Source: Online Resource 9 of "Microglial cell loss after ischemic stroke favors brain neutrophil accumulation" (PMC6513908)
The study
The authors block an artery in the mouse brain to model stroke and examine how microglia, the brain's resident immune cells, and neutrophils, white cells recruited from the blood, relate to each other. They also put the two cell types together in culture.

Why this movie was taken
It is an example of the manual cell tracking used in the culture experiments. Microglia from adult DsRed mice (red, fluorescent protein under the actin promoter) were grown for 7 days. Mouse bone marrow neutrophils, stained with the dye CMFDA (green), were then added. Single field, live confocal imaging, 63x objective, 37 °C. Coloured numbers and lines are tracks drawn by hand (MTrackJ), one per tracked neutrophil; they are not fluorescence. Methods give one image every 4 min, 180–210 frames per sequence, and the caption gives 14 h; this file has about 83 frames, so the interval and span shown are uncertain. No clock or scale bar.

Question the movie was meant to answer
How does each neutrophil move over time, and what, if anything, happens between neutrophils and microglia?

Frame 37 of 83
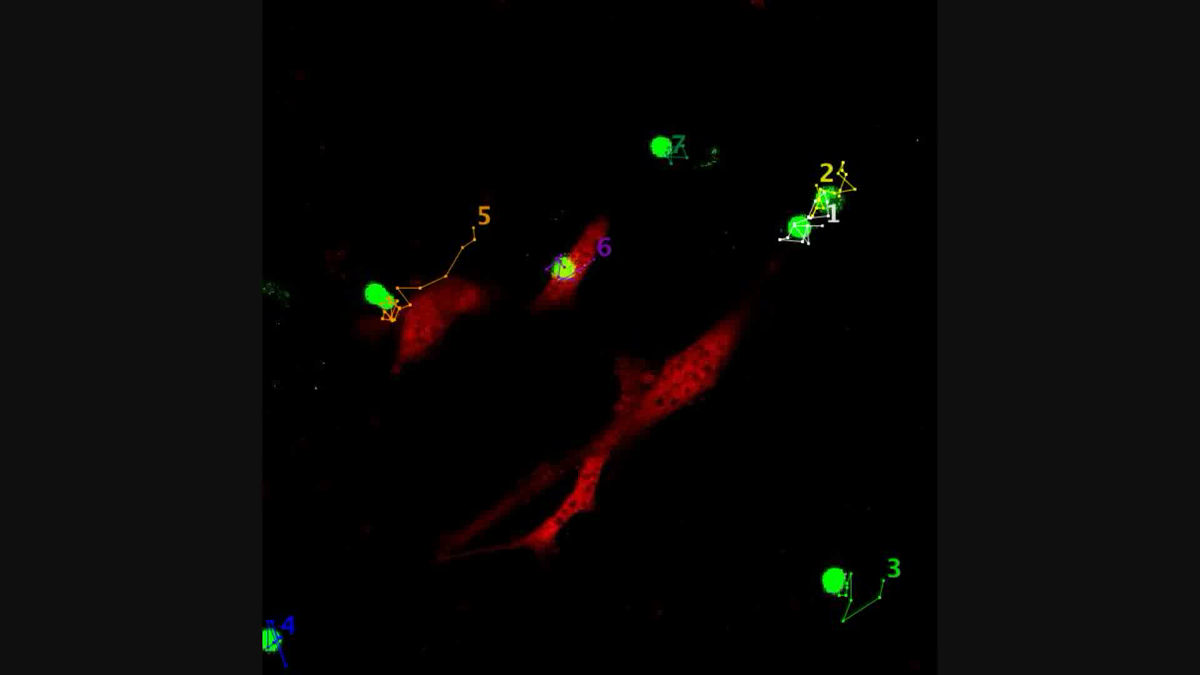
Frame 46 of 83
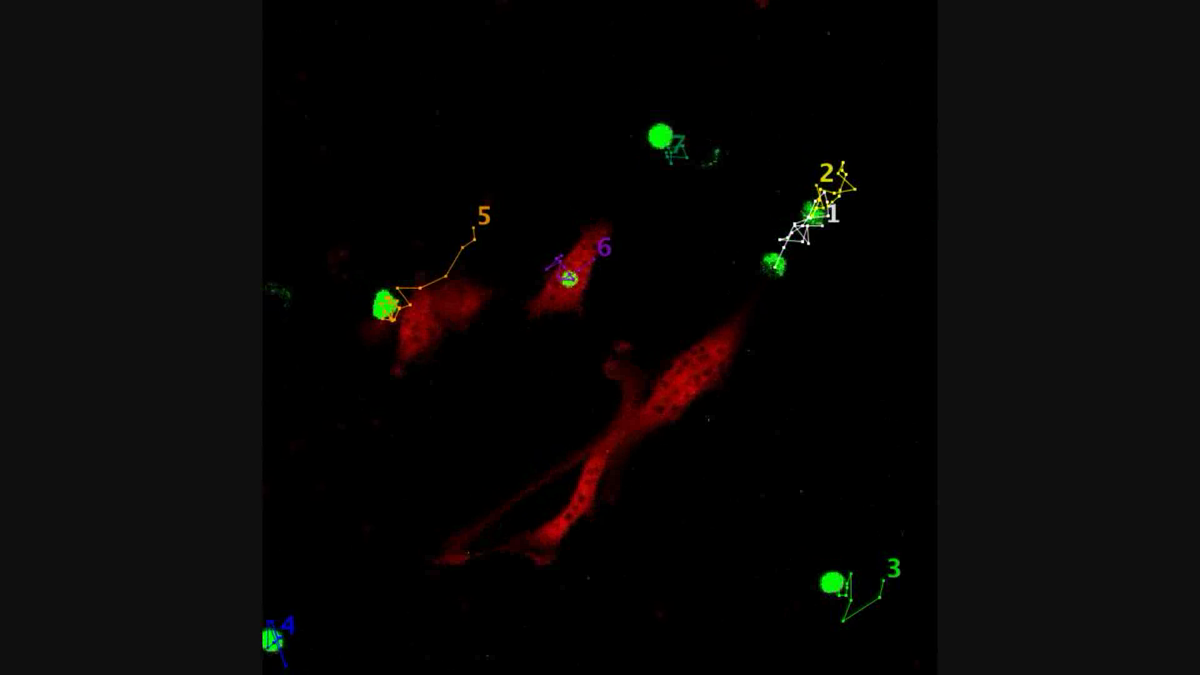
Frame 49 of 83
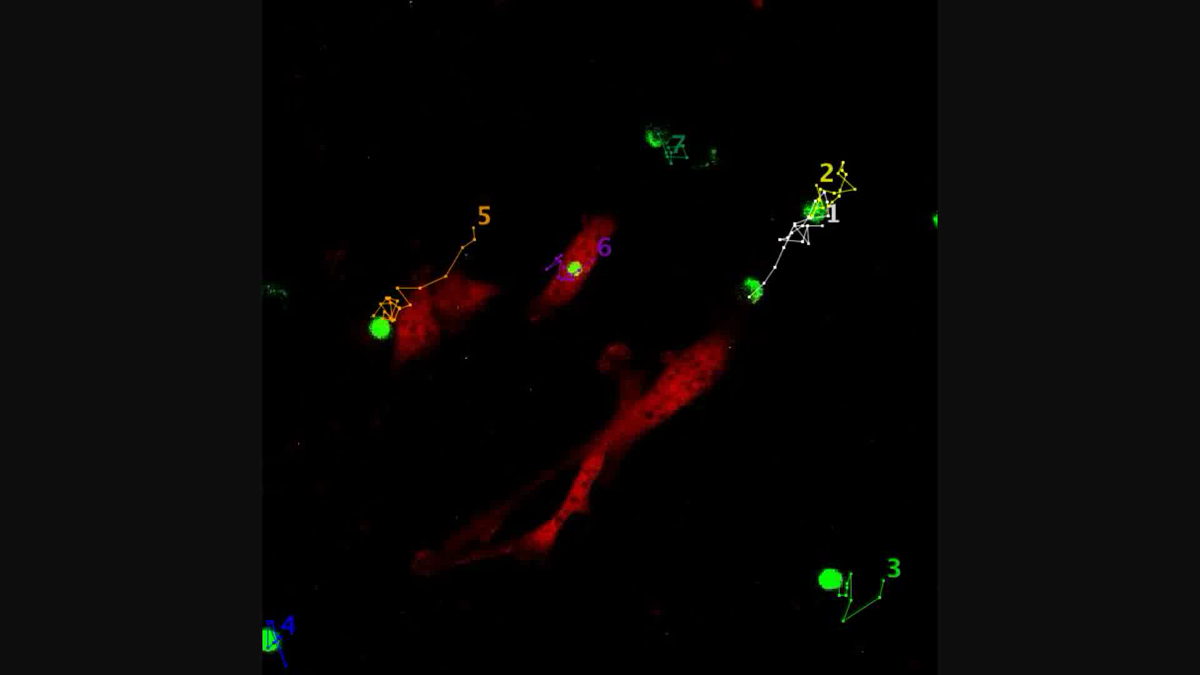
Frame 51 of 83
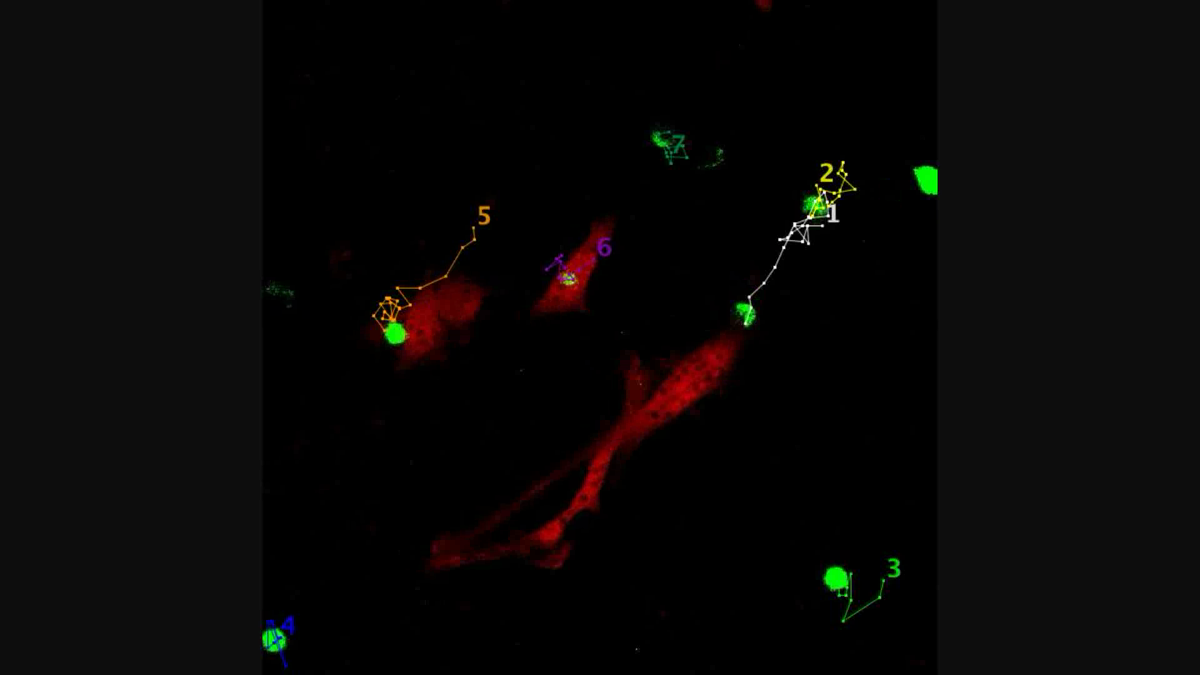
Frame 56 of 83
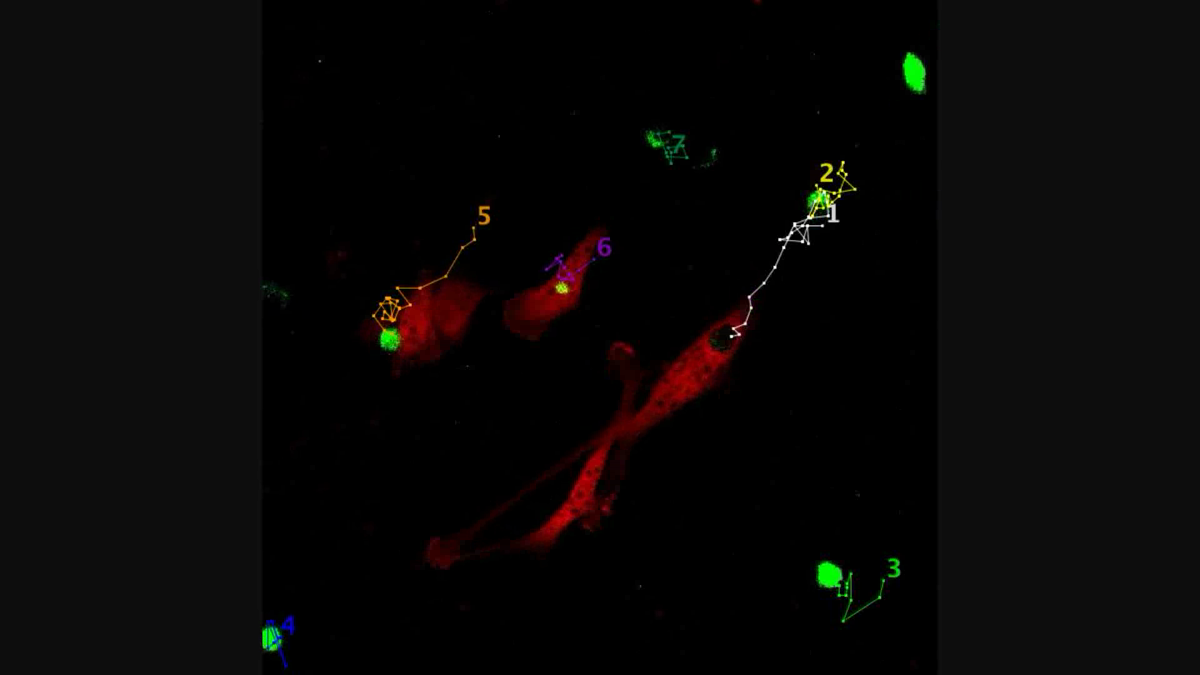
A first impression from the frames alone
One neutrophil is delivered along a standing process while its neighbour on the same process stays put. Seen: neutrophil 1 separates from neutrophil 2 and runs almost straight to the microglial body, where DsRed surrounds it. Neutrophil 2 stays where it was left. From the 3D record cited in the notes, the process stays extended past neutrophil 2, so whole-process shortening cannot explain the run. Inference: the process may act as a cargo-selective conveyor, for example through local coupling of adhesion receptors to rearward actin flow, with neutrophil 2 uncoupled or gripping the substrate. The speed of nearly 1 µm/min is below that of a free neutrophil here, but slow crawling by neutrophil 1 is not excluded. Only one run is complete.

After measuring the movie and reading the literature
Two neutrophils move in along one microglial arm
In one culture, two neutrophils on the same long arm of one microglial cell moved into its body about five hours apart; the first ran in while the arm's tip stayed put, and the second came part of the way as the arm shortened and the last part as the arm grew out again.

The tests that would show transport by the process have not been done: no beads or fixed neutrophils on a process, no actin or membrane label, no inhibitor, and about five minutes between images. What follows is movement seen in one microglia with two neutrophils.

The run itself is real. In frames 42 to 53 neutrophil 1 leaves its neighbour and goes 46 um almost straight to the cell body at about 0.9 um/min, where DsRed surrounds it, while neutrophil 2 shifts by about 1 um. Online Resource 8, the same field in 3D, supplies clock and scale: one frame is about 4.86 min. There the tip beyond neutrophil 2 hardly moves during the run, 0.16 px/min against 2.41 for the cargo.

Neutrophil 2 did not stay put for good. It enters the body at about 9 h 15, five hours after the first, so lasting cargo selection is contradicted. Its journey is mixed. About 151 of 248 px inward came in stages between about 5 h and 8.5 h while the tip also shortened, with a small backward drift between. Only the last 89 px, from 8 h 46 to 9 h 15, ran against an extending tip: cargo in at 2.90 px/min, tip out at 5.08. So inward movement without shortening is seen in one complete run and one last leg. The projected speeds are similar, but the views differ and true speeds were not compared.

Other results weaken the conveyor reading. Neutrophils 5 and 3 move at 0.8 to 0.96 um/min early in the movie, so neutrophil 1's speed does not rule out crawling, although a free neutrophil passing at that time was faster, 2.8 to 6.9 um/min. The process beyond neutrophil 1 is barely visible in the raw movie. The taper near the body fades and blunts, so local shortening is possible. The human movie gave no clear case by eye. A rounded neutrophil without a visible front still favours being carried, on the surface or as a phagosome, but that is inference.

The paper says both neutrophils are phagocytosed, and Fig. 6a shows stills of this cell, the last with the process extended. In the passages read it does not measure the movement. The nearest known result is in zebrafish, where microglia return phagosomes from branch tips to the soma and take one neuron at a time. What is left as new is small: a whole neutrophil as cargo, a slow run, and a tip that was measured standing still or advancing. I score it as a new case of a known kind.

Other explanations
(1) The neutrophil crawls along the process, about 25%. For: n5 and n3 move at 0.8-0.96 um/min early in the movie, so n1's speed does not separate carried from crawling. Against: rounded shape, steady inward course, and n1 slower than the one free cell measured at the time (2.8-6.9 um/min). Not excluded. (2) Whole-process shortening: rejected for run 1 and for n2's last leg, but it accompanies most of n2's earlier approach, so it is a real contributor there. As sole cause, about 3%. (3) Local shortening or flow between cargo and body with the distal part kept or regrown, about 10%. For: the proximal taper fades and the front blunts at frames 47-50. Not excluded. (4) Focus or tracking artefact, about 2%: n2 and n3 hold position, and the 3D record shows the same run. (5) n2 permanently uncoupled: rejected; a temporary difference in grip or readiness, or one-at-a-time handling, is open. Dimming is not a sufficient trigger: n2 is dim by frame 37, hours before it goes in.

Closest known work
Nearest, opened: PMC9674339 (eLife 2022, zebrafish microglia): phagosomes form at the tip of a long branch, phagosome and centrosome then move back to the soma, and one neuron is taken at a time, with sequential uptake of two shown. Same: branch capture, inward delivery, sequence. Left as new here: a whole neutrophil as cargo, a slow run of about 50 min, and a tip measured as static (n1) or advancing (n2, last leg) during inward movement. Others opened: PMC2518865, virus particles move toward the cell body outside actin-rich protrusions with actin flow; 55 nm cargo on HeLa. PMC5299216, beads carried rearward at the speed of actin on fibroblast lamellipodia. PMC6427835, microglial filopodia/lamellipodia extend then retract to internalise myelin debris, which fits n2's earlier approach better than n1's run. PMC5854356, microglia extend processes to neutrophils and take them up in stroke in vivo; no transport along a process in the passages read. PMC6670327 (Neumann 2008, microglia engulf neutrophils) is not in the open collection, so a precedent there is untested.

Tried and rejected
My earlier wording that n2 repeated the same journey at the same pace on a standing process: narrowed after rereading a check, since most of its path came with net tip shortening. Speed as proof against crawling: dropped, because n5 and n3 reach n1's speed. Tip-cargo correlation before run 1 (0.78 for positions, 0.23 for changes): not used, the rendered camera was still turning for part of that span; the level correlation would favour coupling to the tip. Red profile on the process axis: contaminated by the white overlay, replaced by a masked corridor. Dimming as trigger: rejected. n2 steps in frames 54-83: blob overlaps the yellow overlay, unreliable. Searches for surface conveyance of whole cells by microglia found nothing closer.

